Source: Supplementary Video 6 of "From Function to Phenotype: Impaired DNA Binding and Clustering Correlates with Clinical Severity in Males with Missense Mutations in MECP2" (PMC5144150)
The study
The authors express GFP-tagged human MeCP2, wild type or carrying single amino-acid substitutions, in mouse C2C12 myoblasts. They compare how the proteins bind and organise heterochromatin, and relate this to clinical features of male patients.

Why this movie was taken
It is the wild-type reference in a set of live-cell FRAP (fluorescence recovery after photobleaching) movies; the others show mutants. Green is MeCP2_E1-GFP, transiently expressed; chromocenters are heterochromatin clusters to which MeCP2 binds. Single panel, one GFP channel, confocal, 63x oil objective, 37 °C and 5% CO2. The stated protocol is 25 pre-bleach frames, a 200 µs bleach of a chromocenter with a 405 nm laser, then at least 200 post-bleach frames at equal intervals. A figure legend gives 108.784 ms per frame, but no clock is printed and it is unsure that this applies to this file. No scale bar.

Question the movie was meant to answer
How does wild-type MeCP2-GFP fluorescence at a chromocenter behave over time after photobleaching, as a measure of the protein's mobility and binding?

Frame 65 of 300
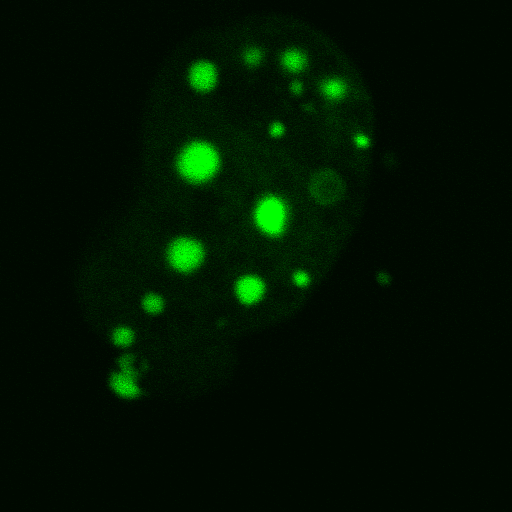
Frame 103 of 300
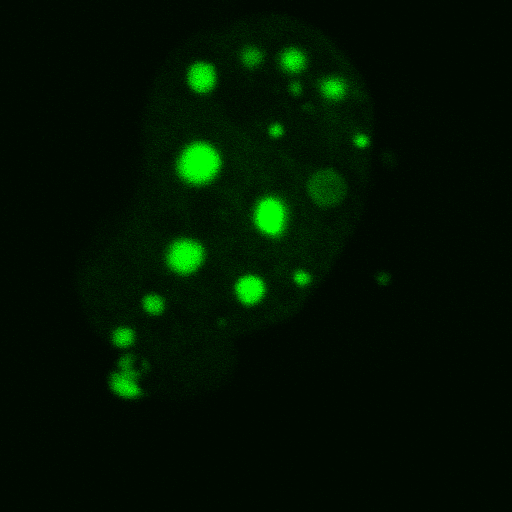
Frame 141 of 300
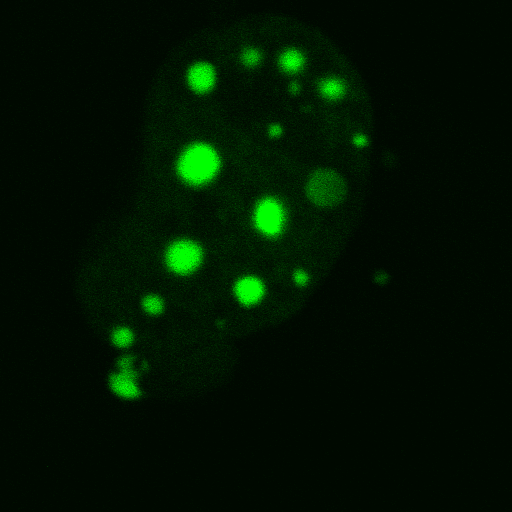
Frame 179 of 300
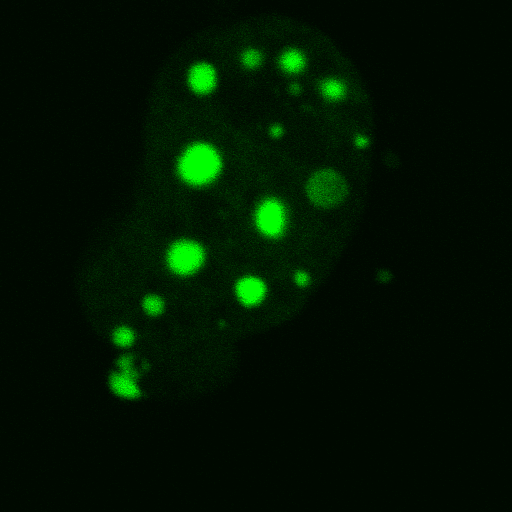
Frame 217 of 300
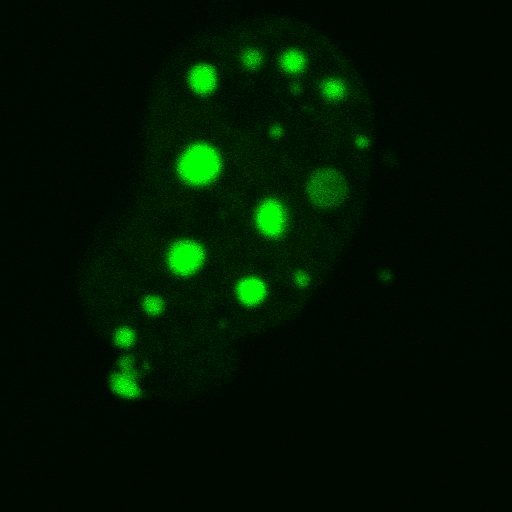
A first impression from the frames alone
Volume dilution alone might explain the lasting dimness, so exchange may be nearly complete. The earlier notes corrected for swelling by area, but a confocal section through a body thicker than the section reports concentration, which dilutes with volume. Inference: if the 50% widening is equal in all directions, volume rises about 3.4-fold. A core at 60% of its former brightness then holds about twice its starting fluorescence, similar to the one and a half to two times seen in intact bodies. So the apparent shortfall might not show retained bleached MeCP2 at all. This would change the reading of this reference cell from partial toward near-complete exchange within about half a minute, if the legend's frame rate applies. It rests on isotropic swelling and optical sectioning, neither shown here.

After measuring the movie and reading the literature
Swelling may hide part of a bleached spot's recovery
In one cell, the chromatin cluster hit by the bleaching flash swelled by nearly half in width, so part of its lasting dimness could be dilution rather than stuck, bleached protein; but its depth was never imaged, and two mutant cells stay dim even after correcting for swelling.

The question is whether the bleached chromocenter stays dim because bleached MeCP2 is stuck there, or because it swelled and its contents are spread thinner. Two needed tests cannot be run: there is no z-stack to show depth and no DNA label to count binding sites. P152A and P152H also speak against dilution as a full answer.

What is seen: in this one WT cell the target's radius grows from 13.6 px to 18.4 by frames 40-45 and 20.4 at the end (1.47-fold by threshold). Six unsaturated intact bodies keep their size. The 60% brightness is a raw ratio; above nucleoplasm it is 0.45. Intact bodies brightened 1.7-fold, leaving the target at 0.26 of them. Corrected by area this is 0.59, by a section-matched exponent 0.70, by volume 0.89; simulated spheres show that cubing over-corrects. None reaches 1, and recovery is still creeping up.

The flash also brightened bodies near the target three- to five-fold, and distant ones hardly. Near bodies then fade while distant ones rise. If 41% of MeCP2 were immobile, near bodies should have ended at 2.5-3.1 in most cases. Four of five ended at 1.56-1.94, retaining about 0-17% of their excess; the fifth kept about 70%, and three other bodies ended above the common level. Some fading may be GFP reverting to a dark state, though that would not brighten distant bodies. This test comes from one cell.

Across five other movies, target swelling is clear in three, marginal in one, unreadable in one. Size correction returns the target to about 1 cleanly in one (P152R), too wide to choose area or volume. P152A widens 7% yet ends at 0.51; P152H reaches 0.78 by volume at frame 400; T158M overshoots.

The paper reports the dimness as incomplete recovery with a mobile fraction of 0.59; Fig. 4 plots intensity, not size. Its legend clock conflicts with its image labels; a 68-frame half-time against 64 s favours about 1 s per frame, so 'half a minute' is probably five minutes (inference).

The nearest known result is decompaction of MeCP2-marked heterochromatin by 405 nm light; GFP photoswitching is a known FRAP artefact. What remains is a caution for this cell: the bleach alters the object measured, so a dimness-based immobile fraction is not safe without volume and DNA measurements.

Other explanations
1) Dilution alone, exchange nearly complete (first reader). For: R cubed gives 0.89, interval to 0.99. Against: below 1 at every correction in WT; unfinished rise; fails in P152A and P152H. About 0.15.
2) Retained bleached MeCP2 as main cause (the paper's reading). For: P152A, P152H, body N334; incomplete recovery in other labs' FRAP. Against: 4 of 5 near bodies lose most of their excess. About 0.15.
3) Site damage or MeCP2 eviction as main cause. For: 405 nm damage response in chromocenters is published. Untested here: needs a DNA channel. About 0.15.
4) Optical artefact of focus or saturation. Against: intact bodies keep size, target unsaturated, width stays raised with a flat profile. Below 0.05.
5) Lateral-only widening: area is then correct and the target stays at 0.59. Not excluded; it cuts across 1-3.
6) For the exchange test: near bodies fade because photoswitched GFP reverts to dark, not because MeCP2 leaves. Reversion alone would not raise distant bodies, which rose from 1.0-1.1 to 1.6-2.2, but it may add to the fading; not separately tested.

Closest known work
Nearest: PMC6949026 (opened in passages; Chagin 2019): 405 nm microirradiation of heterochromatin marked with methyl-binding proteins (MeCP2-GFP in mouse cells) causes local decompaction with PCNA recruitment; the authors argue from fast recovery of MeCP2 and MBD1 binding against photobleaching and lost sites. Same: wavelength, marker, decompaction. Differs: a repair study. Left as new: size-corrected recovery of one WT FRAP target and brightened neighbours as an exchange check, in one cell.
PMC11079052 (opened): MeCP2 FRAP in mouse cells, incomplete and without plateau after more than 6 min, WT mobile fraction 75%; no size correction in its formula.
PMC4169462 (opened): photoswitching of GFP distorts FRAP; chromatin decondenses after UV.
PMC9510713 (opened): MeCP2 chromocenter FRAP; no swelling in the passages searched.
PMC7163299 (opened): chromocenters can decompact under a transcriptional activator; half-bleach MeCP2 FRAP.
PMC9458887 (opened): protein access to chromocenters; not this effect.

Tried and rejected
Centroid-based radial profiles in late frames: pulled about 5 px toward the neighbour, replaced by a masked edge-disk fit. Saturated large bodies as reference: their apparent growth and capped peaks are clipping. The neighbour at (250,271) could not be fitted. Display non-linearity: pixel variance rises about linearly with mean above about 30 counts. Duplicate frames: none. Exponential fits of single small bodies gave inconsistent asymptotes (0.83-2.72 across amplitude and area-weighted versions), so end values were used. Choosing area versus volume from the three fast mutants: only P152R was clean, and its interval admits both (0.69-1.23 and 0.84-1.50 late); T158M overshoots, R111G is blurred. Not run: neighbour-exchange test in other movies; z-stack and DNA ratio do not exist here.

